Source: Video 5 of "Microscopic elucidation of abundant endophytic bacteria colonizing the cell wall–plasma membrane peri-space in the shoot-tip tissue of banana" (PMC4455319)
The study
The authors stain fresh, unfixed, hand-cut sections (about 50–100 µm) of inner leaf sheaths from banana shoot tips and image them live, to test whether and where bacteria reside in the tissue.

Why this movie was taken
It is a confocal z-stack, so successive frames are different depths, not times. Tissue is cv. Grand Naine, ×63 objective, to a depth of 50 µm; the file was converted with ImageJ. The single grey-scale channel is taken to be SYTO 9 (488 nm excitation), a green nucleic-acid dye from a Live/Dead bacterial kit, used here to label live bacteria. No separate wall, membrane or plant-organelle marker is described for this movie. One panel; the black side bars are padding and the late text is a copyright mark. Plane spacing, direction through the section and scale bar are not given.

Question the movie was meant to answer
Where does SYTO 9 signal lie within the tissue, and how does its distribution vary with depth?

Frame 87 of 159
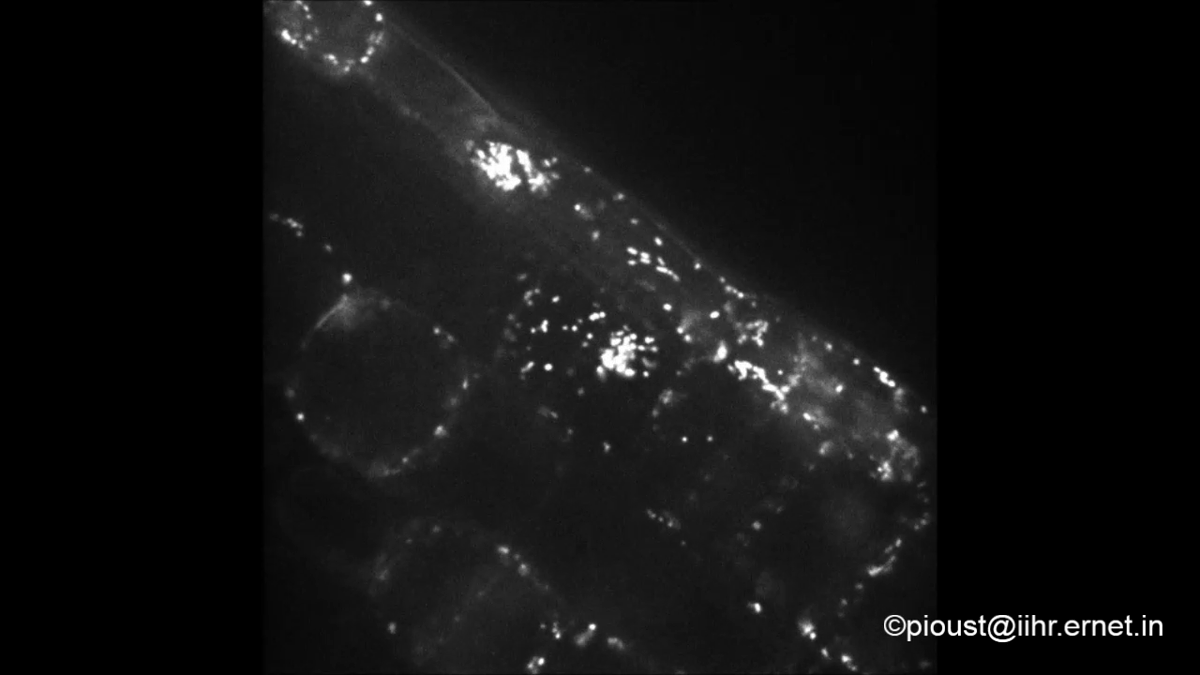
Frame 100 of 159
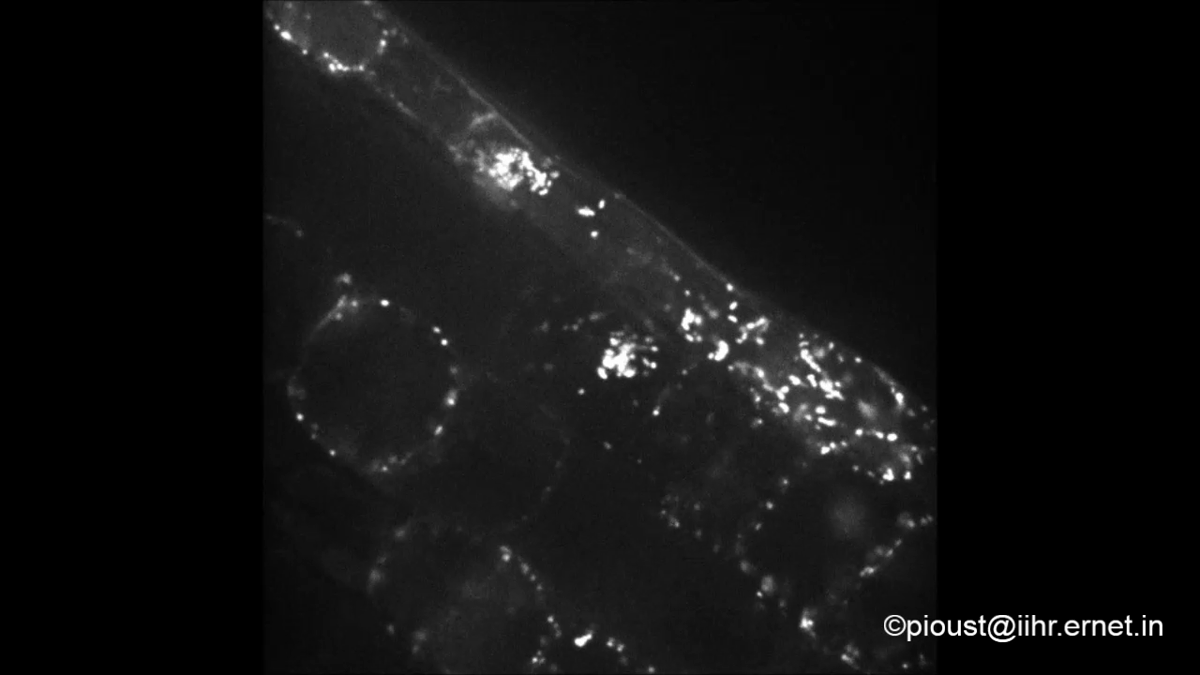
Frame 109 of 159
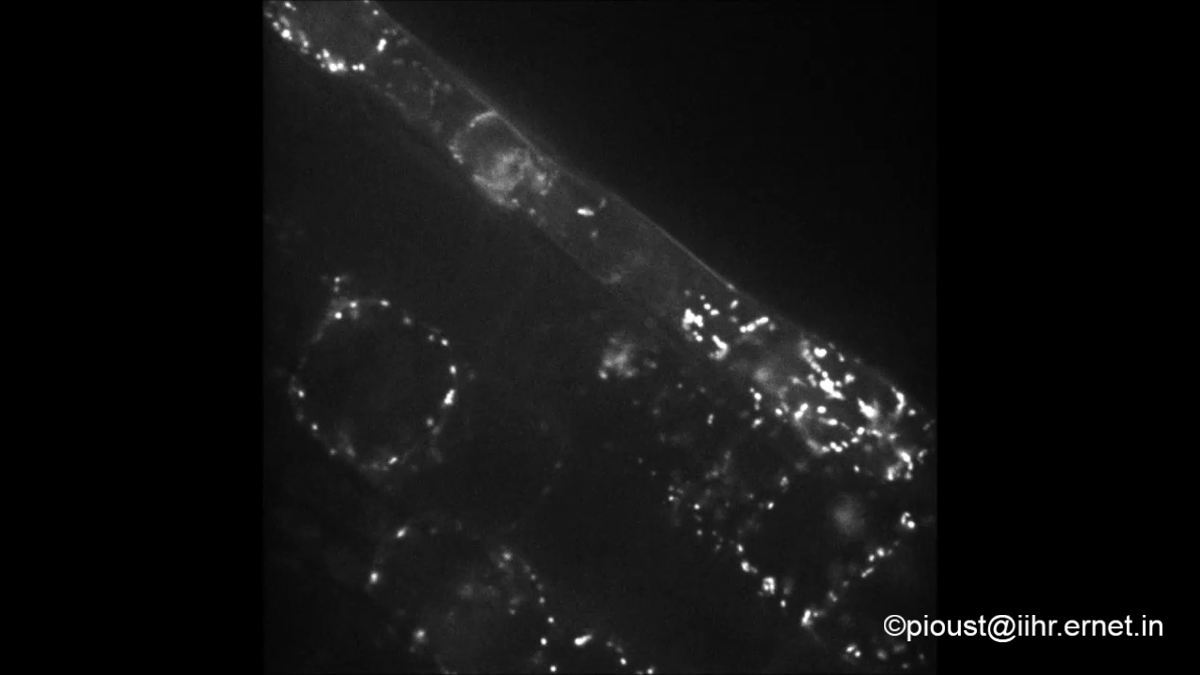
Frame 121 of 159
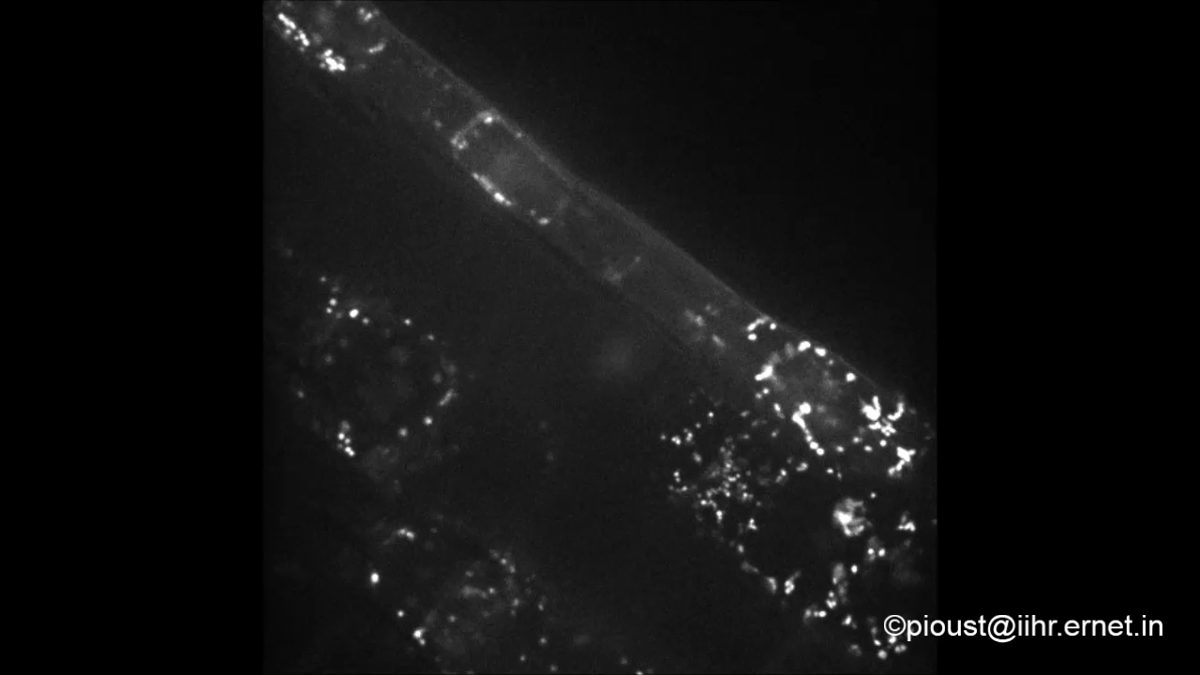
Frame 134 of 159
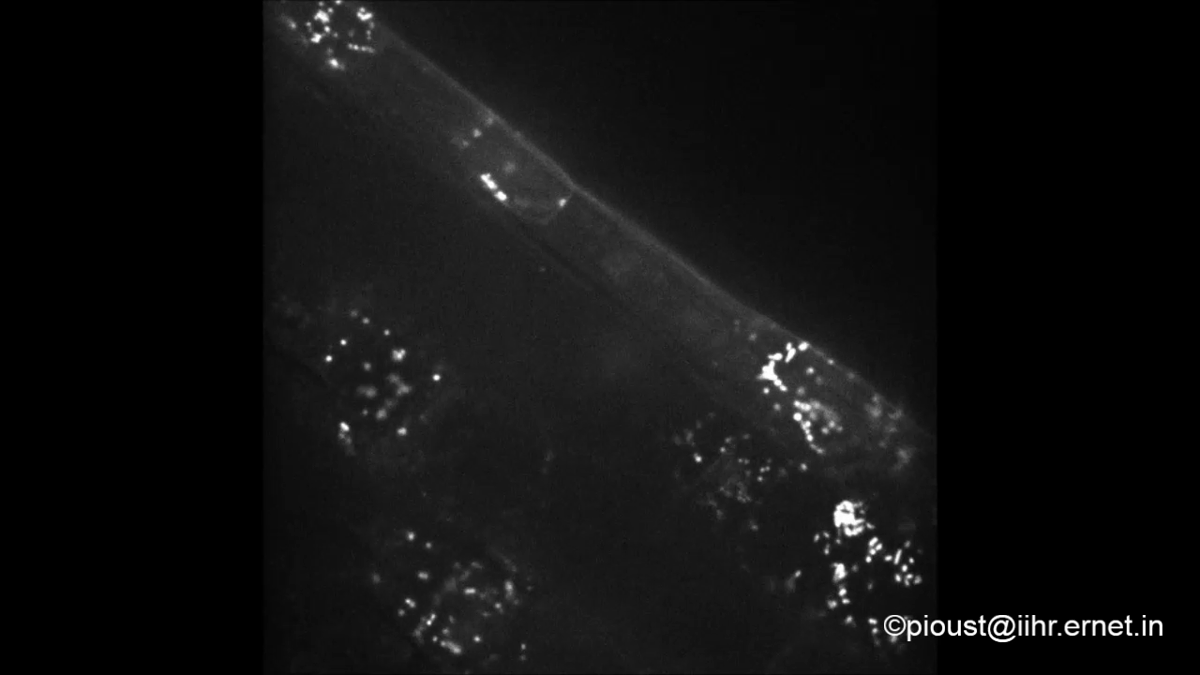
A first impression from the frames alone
One compact, roughly nucleus-sized heap of SYTO 9 bodies in each of three cells, with darker gaps inside. Seen: in three cells a smooth round glow sharpens into one tight, rounded heap, while the cell's other bodies lie singly in a thin peripheral layer. The first two heaps peak at nearly the same depth. The third looks like curved rods and dots packed over a round form with dark gaps, not like a solid mass. Established: plastids and mitochondria often gather around plant nuclei. Inference: a perinuclear basket explains one heap per cell better than chance colonies, but bacteria gathered at a nucleus would be a notable alternative. The puzzle is why a nucleic-acid dye would show the surrounding bodies much more strongly than a nucleus inside them.

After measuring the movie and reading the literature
Tight clumps of stained specks, perhaps at nuclei
In three places in one image stack of banana leaf-sheath cells, dye-stained specks are packed into a tight clump of roughly nuclear size; the clumps are real, but no hollow shell was found in any of the three, and one unlabelled channel cannot show whether a nucleus lies beneath them or what the specks are.

The test that would settle this, a nuclear counterstain with organelle markers, cannot be run on one SYTO 9 channel. The test that could be run, a search for a hollow shell, came out negative in 3 of 3 heaps, though it was not calibrated and clipping limits it.

Young banana leaf-sheath cells stained with SYTO 9 show many small bright bodies, mostly along the cell edge. The first reader noticed one tight heap in each of three cells. All 3 heaps are real. The file holds 37 images; the first is out of order. Heaps 1 and 2 peak together at frames 91-95; heap 3 peaks at frames 130-133. They measure 80x41, 60x41 and 39x30 pixels, with discrete bodies and gaps. If the zoom matches Fig. S3 they are about 6 to 13 um long, roughly nuclear size (inference).

Other parts of the description are weaker. The smooth glow before focus is mostly wider away from focus, as defocus would give. The centre of each heap is brighter than its rim at every plane tested. Heap thickness is undetermined: heap 3, at 5.3 planes, matches the upper quartile of single saturated bodies, yet allowing for blur it could be about 3 planes thick. Looser patches occur elsewhere, and one clear cell has none. Heaps per cell were not counted.

Is a nucleus there? A faint glow persists below heap 1 only, near bright bodies that may contribute. Video 6 groups bodies beside bright nucleus-like bodies, but 0 of 5 other movies repeat the dense heap. Videos 1 and 2 show nuclei as smooth discs with a bright spot, and none is visible at heaps 2 or 3. Some heaps may be the nucleus itself: heap 3's joined rods and heap 2's radiating rods could be condensed chromosomes, which would remove the puzzle of an unstained nucleus. I put organelles gathered at a nucleus at 0.4, a chance pocket of cytoplasm at 0.25, chromatin at 0.2, bacteria at 0.1 and artefact at 0.05. Position, identity and cause are all untested.

The paper does not describe the heaps. It ascribes large green bodies to bacteria lying close together out of focus, reports some nuclear staining, and says bacteria appear singly. The nearest paper, from the same lead author, reports SYTO 9 spots adhering to the banana nuclear envelope after permeabilisation (PMC4038436); a bacterium aggregating around pine nuclei is also known (PMC8842435). What remains new is small: a dense heap in this preparation, with no proof that it sits on a nucleus.

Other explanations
1. A chance or corner pocket of cytoplasm, unrelated to the nucleus (about 0.25). For: looser patches occur elsewhere; H3 may be one body layer thick; one cell lacks a heap. Against: by eye the heaps are denser than other face-on cortex (density not measured).
2. Nuclear chromatin itself, as condensed chromosomes or chromocentres (about 0.2). For: H3 is joined curved rods in a round outline; H2 has rods radiating from a centre; no separate nucleus seen at either; videos 3/4 show a very bright bar that could be a metaphase plate. It removes the puzzle of an unstained nucleus. Against: similar bodies lie outside the heaps, H1 trails off into loose granules, and three divisions in one small field would be many. Needs a DNA stain; untested.
3. Bacterial microcolony or bacteria on the nucleus (about 0.1). For: the authors' view of the bodies and their later claim of adhesion to the nuclear envelope. Against: no organism-specific label in this movie; the paper says bacteria appear singly.
4. Optical or clipping artefact (about 0.05). Blur accounts for the glow and clipping for merged centres, but not for discrete bodies that keep their places over several planes.

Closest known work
Nearest, opened in passages: PMC4038436 (same lead author, 2014). Same dye, plant and tissue; green spots reported as bacteria 'adhering to the nuclear envelope' in leaf sheath (after 1 h enzyme permeabilisation) and in embryonic cells (Figs 4, 5, legends read, images not viewed). It says plastids and mitochondria stain after Triton, so staining depends on permeability. Left as new: only the dense single heap in leaf sheath for which no permeabilisation is described, and whose nuclear position is unproven.
PMC8842435 (opened): states that Methylorubrum extorquens DSM13060 aggregates around host nuclei in pine, citing Koskimaki 2015 (PMC4453540, not opened). Different host, tagged known strain.
PMC10632781 (abstract only): chloroplast clustering around the nucleus is a well-known plant stress response; organelles, not SYTO 9 bodies.
PMC6143240 (abstract only): SYBR Gold can preferentially label mitochondrial nucleoids in live cells; support by analogy only.

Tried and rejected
Hollow shell by reslice and radial profile: 0 of 3; no known shell was used to validate, and clipping or axial blur could hide a small hollow. Pre-focus glow as evidence of a nucleus: rejected, mostly defocus, though the H2 width trend is weak and H3 is not strictly monotonic. An earlier reading of H2 and H3 as flat patches: withdrawn, because blur-corrected thickness could be 3-4 planes. Exactly three heaps: rejected, looser patches exist. Matching dense heap in other movies: 0 of 5. Automated segmentation of the fourth patch caught a 33 px fragment at the wrong plane and was not used. Not done: cell segmentation, heaps-per-cell count, local density comparison. Plane spacing and scale are not given.

